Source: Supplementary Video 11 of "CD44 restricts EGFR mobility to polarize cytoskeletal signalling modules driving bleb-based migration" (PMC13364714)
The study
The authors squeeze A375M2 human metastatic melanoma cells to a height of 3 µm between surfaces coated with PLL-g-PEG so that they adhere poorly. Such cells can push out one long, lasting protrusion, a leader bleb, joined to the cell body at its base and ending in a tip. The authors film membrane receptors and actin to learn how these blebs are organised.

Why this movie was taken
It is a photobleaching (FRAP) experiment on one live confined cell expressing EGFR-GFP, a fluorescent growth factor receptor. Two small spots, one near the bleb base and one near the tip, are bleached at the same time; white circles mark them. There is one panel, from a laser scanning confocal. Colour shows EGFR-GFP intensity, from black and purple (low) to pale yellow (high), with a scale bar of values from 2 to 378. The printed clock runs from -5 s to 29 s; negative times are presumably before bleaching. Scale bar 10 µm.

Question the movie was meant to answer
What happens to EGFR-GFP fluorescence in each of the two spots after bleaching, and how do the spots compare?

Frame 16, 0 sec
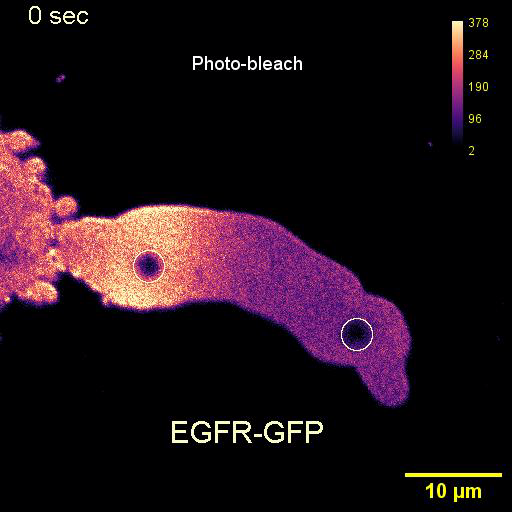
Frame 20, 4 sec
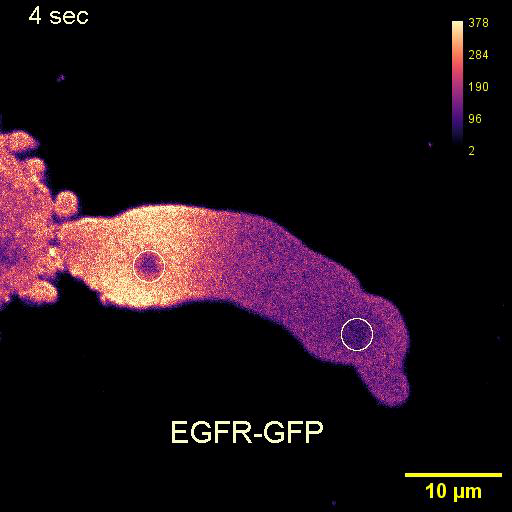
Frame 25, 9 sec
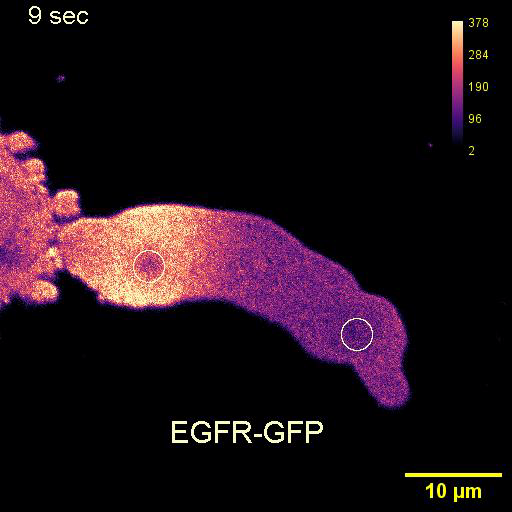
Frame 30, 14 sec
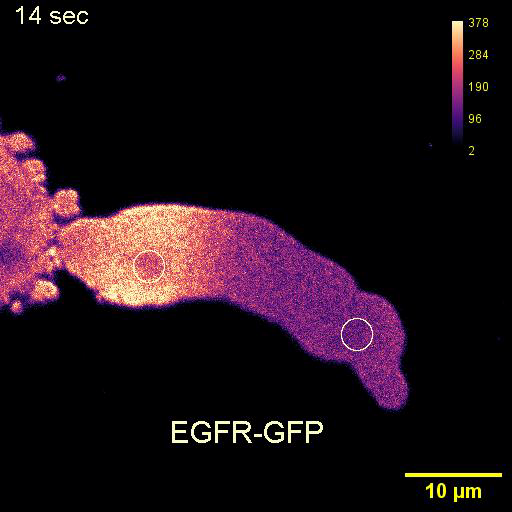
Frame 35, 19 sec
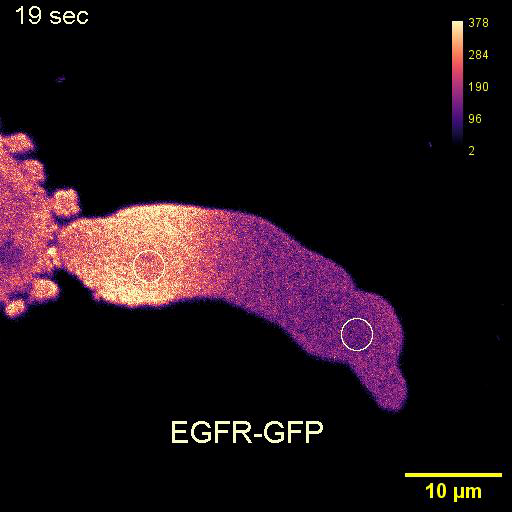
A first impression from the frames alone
EGFR brightness and mobility are nearly reciprocal between base and tip, as reversible retention predicts. Frames: EGFR-GFP is about 2.5 times brighter at the base, and the base spot refills about three times more slowly (about 0.06 against 0.2 µm²/s in the notes). Theory: if receptors bind and release quickly and the free pool has evened out along the bleb, total density should scale as 1/(effective diffusion). Here density times mobility agrees between the ends to within roughly 30%. Simple uniform slowing (a more viscous or obstructed membrane with no affinity) would slow exchange without enriching receptors at equilibrium. Inference: one parameter, the bound fraction (about two-thirds at the base if the tip is mostly free), could explain both the gradient and the FRAP difference. Fine membrane folding could produce a similar reciprocity, so it must be excluded in the same cell. This is one cell with two points, so the match could be chance.

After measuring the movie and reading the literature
Base receptors brighter and slower, only roughly in proportion
In one squeezed melanoma cell, a growth factor receptor is about 2.4 times denser and 3 to 3.8 times slower to spread at the base of the protrusion than near its tip; the two ratios are of similar size but not equal, and the movie does not show that reversible sticking causes the build-up.

The tests that the reader's idea needs (many spots per bleb, CAAX in the same cell, paired spots after CD44 loss) cannot be run on these movies, so the mechanism is untested. What follows is one cell and two spots.

EGFR-GFP is denser and slower near the base than near the tip. After inverting the colour scale, pre-bleach density is 310 at the base spot and 128 at the tip spot, a ratio of 2.4. Both spots bleach to similar depth; by 4 s the tip has regained 0.74 of its pre-bleach level and the base 0.53. The widening bleach profiles give D of 0.053 and 0.195 µm²/s, a ratio of 3.7 (bootstrap 3.3-4.0), with almost no immobile fraction. Clipping is 1.3% at the base and the bleb fades about 4%, so display artefacts do not explain this.

The ratios are of similar size but not reciprocal. In 7 of 7 fits density × D is larger at the tip, by 1.35-1.58 fold.

I tried for independent evidence. In Video 9 a stripe is bleached across the EGFR gradient. The fit preferred no dependence of D on density, but synthetic stripes with and without reciprocity could not be told apart, so this cannot be counted. In Video 12 the control base is enriched 2.2-fold with D 0.037, and the CD44-depleted base is not enriched with D 0.060. The direction fits; the 1.6-fold change falls short of the 2.3 expected, and that unenriched base is about as slow as the enriched base of the main movie. These are different cells.

The slow base (16 paired blebs) and the CD44 dependence are the paper's conclusions. Its model ties slow mobility to enrichment through one corralling efficiency that scales diffusion and forward advection together, so receptors lag membrane flowing to the tip. Slowing without affinity can thus enrich; the reader's contrary claim holds only without flow and with Fickian diffusion. The reader's evened-out free pool is also strained: by my estimate diffusion over 23 µm takes over 1000 s even at the tip's D, against modelled turnover of 0.003 per s and flow of about 0.1 µm/s. Folding is unlikely, since CAAX is flat along a bleb, but in another cell.

Diffusion-trapping of receptors is a familiar idea at synapses. This is a real and mostly reported contrast with an unproven quantitative gloss.

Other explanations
1. Fast reversible retention at equilibrium, density ∝ 1/D, one bound fraction (about 15%). For: ratios 2.4 and 3-3.8 are of like size; recovery nearly complete. Against: mismatch of 1.35-1.58 fold in 7 of 7 fits; two different bound fractions; unenriched CD44-siRNA base as slow as the enriched main base (different cells); diffusion over the 23 µm between spots takes, by my estimate (L²/2D), about 1300 s at the tip D and 5000 s at the base D, while the source model uses flow of about 0.1 µm/s and turnover 0.003 per s, so an evened-out free pool is doubtful. 
2. Non-equilibrium corralling plus forward membrane flow, the paper's model (counted within the best explanation). D and V are both scaled by (1-ε) with Fickian flux, so restricted mobility enriches receptor because it lags the membrane. This undercuts the claim that slowing without affinity cannot enrich, which holds only with no flow and ordinary Fick flux. 
3. Membrane folding (about 5%). For: raises brightness and slows apparent spread together. Against: CAAX flat in Video 9, 41.9-44.3, and CAAX and GPI flat in Fig. 4i,j; never in the same cell, so not excluded here. 
4. Separate causes with a near match by chance (about 10%): two points cannot reject it. 
5. Imaging or fitting artefact for the direction (<3%): same frames, same circle size, little clipping or fading; paper repeats the direction in 16 blebs.

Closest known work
Nearest opened: PMC13364714, the source (opened in parts): same cell, slow and enriched base, CD44 dependence, one corralling parameter; left as new is only the comparison of density × D, which comes out unequal. PMC6930922 (opened, passages): review of receptor diffusion-trapping at inhibitory synapses, equilibrium between stabilised and free receptors, traps set by scaffold binding; same idea, different cell and scale, no reciprocity test in the passages read. PMC11670235 (opening of abstract only): MEX-5 gradient forms through a differential-diffusion mechanism; cytoplasm, not membrane. PMC7548125 (opening of abstract only): CD44-spectrin picket fence alters bystander molecules; no density-mobility law seen.

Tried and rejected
Exponent a in D ∝ density^-a from the Video 9 EGFR stripe: fits gave a = -0.25 to 0.22, on the face of it against a=1. Synthetic stripes through the same fit gave 0.1±0.9 (15 s) or 0.2±0.5 (30 s) for true 0 and 0.7±1.2 or 1.0±0.6 for true 1, and up to 71% of base-side pixels are clipped. So it leans against reciprocity but cannot be counted. The CAAX stripe fit stopped on a coding error and was not rerun; no CAAX D is given. Video 12: knockdown/control D ratio 1.6 against about 2.3 expected from the enrichment change, short of the prediction, but the cells are different, lack pre-bleach frames and have no tip spot.

